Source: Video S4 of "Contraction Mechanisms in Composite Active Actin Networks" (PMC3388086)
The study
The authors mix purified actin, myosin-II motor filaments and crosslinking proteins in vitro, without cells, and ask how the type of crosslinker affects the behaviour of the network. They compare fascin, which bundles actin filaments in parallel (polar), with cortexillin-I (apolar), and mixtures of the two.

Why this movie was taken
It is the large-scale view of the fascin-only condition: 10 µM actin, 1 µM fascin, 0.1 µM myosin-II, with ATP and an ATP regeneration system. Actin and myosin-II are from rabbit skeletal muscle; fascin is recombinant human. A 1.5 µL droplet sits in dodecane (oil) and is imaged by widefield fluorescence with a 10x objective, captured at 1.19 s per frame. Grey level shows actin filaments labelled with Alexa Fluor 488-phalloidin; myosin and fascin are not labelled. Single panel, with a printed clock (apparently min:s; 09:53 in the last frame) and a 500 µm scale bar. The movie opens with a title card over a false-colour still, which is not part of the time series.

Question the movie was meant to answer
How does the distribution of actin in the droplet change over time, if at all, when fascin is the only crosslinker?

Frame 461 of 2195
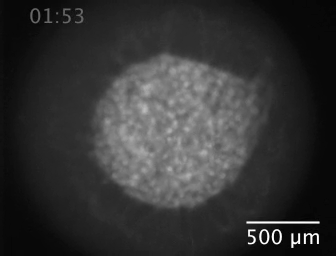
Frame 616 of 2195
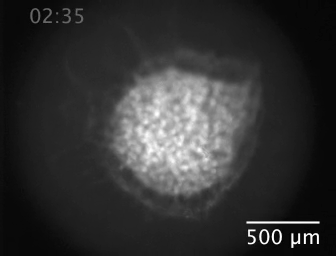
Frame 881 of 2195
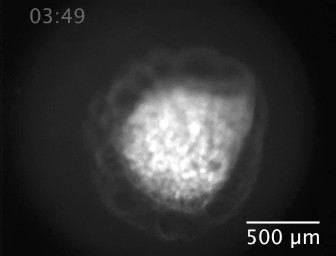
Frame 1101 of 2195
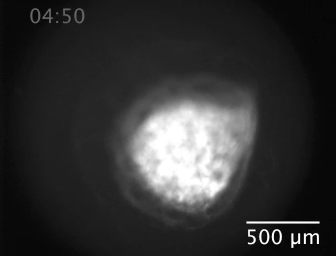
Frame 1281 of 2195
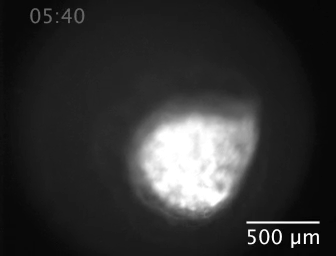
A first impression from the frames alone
Actin contracts in four rounds, each forming in fluid the previous round had cleared. The frames show one main collapse. Fainter networks then detach and close in from about 01:45, 02:25 and 04:00, each weaker than the last, and later material merges with the main gel. The background describes a closed droplet with a fixed load of actin, fascin and myosin, so a single collapse would be the simple expectation. Repeated contraction means filaments, links and active motors are left behind or regenerated within a minute or so. Repeated contraction with turnover is known from cell extracts, but this system has no added turnover factors, and phalloidin should stabilise labelled filaments. Inference: ongoing polymerisation of leftover monomer, incomplete capture, or separate layers at different depths could each supply the later rounds. The intervals are not strictly regular, so a true oscillation is not shown.

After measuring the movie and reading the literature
Actin droplet contracts in successive, weakening waves
In one droplet of purified actin, fascin and myosin, the actin network collapses inward and then fainter networks close in one after another from the partly emptied fluid (three clear rounds and a faint, patchy fourth), as the source paper itself reports.

What cannot be tested comes first: this is one droplet, in widefield, with only actin filaments labelled. The cause of the later rounds is therefore not shown by the movie.

What is seen is clear. After the main gel pulls away from the droplet edge, a second, fainter network closes in through the outer fluid, then a third with arched, bubble-like edges, then a very faint fourth. Kymographs show separate fronts rather than one continuous inflow. An automatic tracker found rounds one, two and three in 10, 10 and 9 of 10 usable sectors. It found the fourth in 6, one of which is no better than its false positives, leaving 5 of 10. So three rounds are general around this droplet and the fourth is partial. Upward, the fronts pass a fixed radius at about 65, 120, 201 and 264 s, and the fluid behind them dims by 24.5, 7.4, 4.8 and 2.5 grey levels.

Some measurements count against the first reader's wording. Downward, the fourth round removes no measurable signal. The third rim is brighter than the second, so only the signal removed declines. The fluid is partly, not fully, cleared. Intervals are uneven.

Four other movies, none of the same condition, show no repeated rings. Cortexillin and the mixture give one collapse plus other late structures, and actomyosin alone none. Fascin at lower actin forms clumps that later shift inward together, and my tracker alone would not distinguish this from rings.

The likeliest explanation is repeated gelling and contraction: leftover actin polymerises, fascin bundles it, and myosin contracts the network once it spans the droplet. Re-linking of leftover filaments without growth is a live rival, and depth layers are not excluded. Phalloidin at 0.6 µM against 10 µM actin need not prevent growth.

None of this is new. The authors report 'multiple contraction waves' for this movie, label three in Fig. 3B and map periodic contraction in Fig. 4C. They give the same gel-growth account, compare it with cell extracts, and attribute the small number of waves to missing turnover factors. Figs 1, 6, S1, S5 and S6 add no further account of the waves. Persistent waves in frog-egg extract droplets stop when polymerisation is blocked, which fits the explanation by analogy only. What remains new is a set of timings and a patchy fourth round in a single droplet.

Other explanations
1. Incomplete capture, with leftover filaments slowly re-linking and no new growth (about 17%; may act together with growth). For: much signal remains after round 1. Against: nothing in this movie separates it.
2. Layers at different depths collapsing separately (about 7%). For: widefield cannot resolve depth. Against: tracked fronts start at r of about 120-160 px at successive times and I saw no second rim beforehand (by eye). Not excluded.
3. Artefact (about 1%). Near-identical neighbouring frames exist (34 pairs, title card included), S2 shows global brightness jitter of up to 2.6 levels and fading from 113 to 87. These act at all radii together and cannot make slow inward fronts. The tracker does find the known collapse in S1.
4. True oscillator: not supported; intervals uneven, signal runs down.

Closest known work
Nearest: PMC3388086 (opened), the source paper: same movie, same observation, same explanation; three waves labelled. Left as new: front timings, signal steps and a faint fourth round in 5 of 10 sectors of one droplet.
PMC7295813 (opened, passages): Xenopus extract droplets; first collapse, then periodic boundary-to-centre actomyosin waves for over 90 min; abolished by cytochalasin D, not persisting with phalloidin; it attributes periodic gelation contraction to Field et al. Differs: extract with Arp2/3 and turnover, persistent waves.
PMC7173961 and PMC3162599: search abstracts only, not opened. The extract paper cited as ref. 24 was not opened.

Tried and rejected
One continuous inflow: rejected by separate kymograph fronts and tracks. Regular oscillator: rejected, uneven intervals. Strict weakening of every rim: rejected for contrast, kept for signal removed in the upward direction. Four rounds in every direction: rejected, round 4 sound in 5 of 10 sectors. Gain-4 views of other movies were overexposed, replaced by log-scaled sheets. Depth layering and polymerisation dependence: no test possible on these files.

